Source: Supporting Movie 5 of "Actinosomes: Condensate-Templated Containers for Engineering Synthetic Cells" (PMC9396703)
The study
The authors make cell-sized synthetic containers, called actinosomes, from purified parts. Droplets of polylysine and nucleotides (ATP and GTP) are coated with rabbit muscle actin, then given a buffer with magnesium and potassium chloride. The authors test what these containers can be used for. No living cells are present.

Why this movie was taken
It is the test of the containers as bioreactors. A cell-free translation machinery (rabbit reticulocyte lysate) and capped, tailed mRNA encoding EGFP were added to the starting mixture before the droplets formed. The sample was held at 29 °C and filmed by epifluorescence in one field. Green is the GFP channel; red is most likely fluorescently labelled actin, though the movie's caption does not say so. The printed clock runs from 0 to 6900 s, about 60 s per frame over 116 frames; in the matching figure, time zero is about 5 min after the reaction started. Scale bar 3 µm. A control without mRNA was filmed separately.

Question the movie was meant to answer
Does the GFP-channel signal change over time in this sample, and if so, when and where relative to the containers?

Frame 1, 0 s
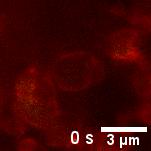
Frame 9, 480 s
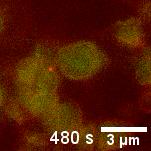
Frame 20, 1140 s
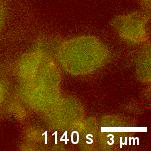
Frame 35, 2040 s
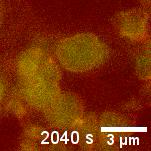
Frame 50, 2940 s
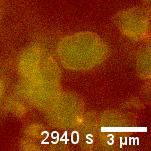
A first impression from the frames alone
Lumen signal fills within minutes, then its excess over the gap plateaus by about 13 minutes. Seen: the central lumen is almost empty in the GFP channel at 0 s, clearly filled at 180 s and near its plateau by 780 s. Containers of very different size and starting brightness fill together. Known: EGFP needs folding and oxidation after translation, and reticulocyte lysate often works for an hour or more. Inference: the onset looks early and the stop looks premature for translation with a maturation lag, although about 5 min of reaction came before time zero. Fast partitioning of something already fluorescent (EGFP made outside, or autofluorescent lysate components) into polylysine-rich lumens would give the same fill-then-plateau curve. So would synthesis ended early by polylysine binding ribosomes, mRNA or nucleotides.

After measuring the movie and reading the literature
Container glow jumps in three minutes, then plateaus
In one film, all six measured container regions gained about 58-70% of their green signal in the first three minutes, broke off within one minute, then rose slowly to a plateau; the paper already plots this rise, and the deciding controls for whether the early jump is newly made GFP are missing.

First, what could not be tested: the no-mRNA film is not supplied, none of the three other movies opened contains a GFP reaction, and no cycloheximide, added-EGFP or bulk-lysate data were found. The cause of the early rise therefore stays open.

The observation itself holds in this one field. In 6 of 6 tracked container regions, some adjoining, green reaches 58-70% of its plateau by 180 s and 88-92% by 660 s. The dark gaps are clipped, so I recovered their level with a censored-noise fit validated on artificially clipped frames. Lumens do begin near gap level. In 5 of 6 regions the late excess stays within 0.91-1.07 of its level at 15-20 min; the sixth declines.

Three cautions follow. Display black equals about 1400 camera counts, from matching the movie to Fig. 4f. 'Dark' therefore means 'below 1400', and the control at about 1120-1280 would look black at that scaling. The mRNA sample's gap seems already brighter than the control's containers, so part of the published difference may be background; this is inference across fields. Next, several steps hit containers and gap together, and one pair brackets the apparent maximum, so the plateau begins at 12-17 min. Last, in 6 of 6 regions growth nearly stops between frames 4 and 5, to at most 0.13 of the preceding step.

That break matters because a pool of EGFP maturing over minutes should not stop lighting up within one minute. No half-time among nine tried reproduced it; the best overall fits need 2.5-3.5 min. The template reads as ordinary EGFP, and the fast superfolder variant took about 7 min in yeast. In the same frames the red channel steps up and down and the field drifts, soon after the authors were focusing. I favour set-up changes mixed with some true signal. Against this, the jump is container-specific and red outlines were already visible, so neither stray light nor blur alone explains it. One regression also suggests that part of the slow phase is additive, which I could not resolve.

Uptake of outside EGFP is not excluded, but the gap does not fall and 20 kDa dextran stays out. Early arrest by polylysine has a precedent in a bacterial system.

The paper plots and describes the rise, early onset and plateau. What is left is a caution about its first three minutes and its control, not a new phenomenon.

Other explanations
1. Translation inside, fast at first and ending early, about 28%. For: higher and rising signal only with mRNA (Fig. 4f, n = 11 against n = 6); slow phase then plateau. Possible arrest by polylysine: ATP/polylysine gave almost no deGFP in a bacterial system, explained there by NTP binding. Against: needs maturation near 2.5-3.5 min and still misses the break (0 of 9 half-times). Elongation is not limiting: 2.5 aa/s in yeast extract, so under 2 min for about 239 residues (inference).

2. Uptake of EGFP made outside, about 10%. For: 3-5 kDa dextran enters, pore about 5 nm, borderline for a compact 27 kDa protein (inference); similar fractional filling in 6 of 6. Against: 20 kDa dextran stayed out for 60 min; the gap does not fall as lumens fill; outside EGFP must mature too.

3. Lysate autofluorescence entering containers, about 3%. Against: lysate without mRNA shows no early rise in n = 6, though it climbs from about 1120 to about 1280 later.

4. Wholly an imaging or display artefact, about 9%. For: clipping at about 1400 counts; four common steps; red steps and drift in frames 1-4. Against: the early jump is container-specific.

Volume-against-surface scaling: not tested; region sizes differ little and clusters adjoin. Similar fractional time courses do not separate rivals 1 and 2.

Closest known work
PMC9396703, the source paper (opened), is nearest: same data, with rise, early onset and plateau plotted and read as translation inside. Left as new: only the critique (clipped floor, common steps, break in 6 of 6 regions unmatched by simple maturation).

PMC10393115 (opened): ATP/polylysine droplets gave almost no deGFP with bacterial IVTT; cites the source paper. Same: polylysine/nucleotide chemistry. Differs: bacterial transcription-translation, droplets without an actin shell, no such kinetic trace.

PMC8938947 (opened): maturation half-times in yeast, sfGFP 6.9 min (5-10.5). Scale only; EGFP not in the table.

PMC7145701 (opened): elongation 2.5 aa/s in yeast extract. Scale only.

PMC6342966 (opened): pre-matured split GFP gives a fast jump then a slow rise; analogy only, different system.

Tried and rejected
Phase-correlation lagged the drift and thresholding merged the central container with the cluster; replaced by template tracking.

Plain gap subtraction is biased while the gap is clipped; replaced by a censored fit, validated.

Stray light as cause of the jump: rejected, gap change -0.1 against +24.7 in containers. Defocus alone: disfavoured, not excluded, since green and red focus may differ.

Went against my reading: pattern regression within container pixels gave slope 0.95 at frame 4 and 0.81-1.06 later, with intercept rising from -43 to about 0, suggesting an additive rather than proportional slow phase. Its intensity range is narrow, and the region-to-gap excess scales proportionally, but the conflict is unresolved: part of the slow phase could be haze or offset. L mid has t50 265 s, and UR drifts down late.

First maturation fit hit its grid limit for slow half-times; rerun on a wider onset/duration grid: same ranking. Some of those fits still sit on the -5 min bound set by the stated reaction start.

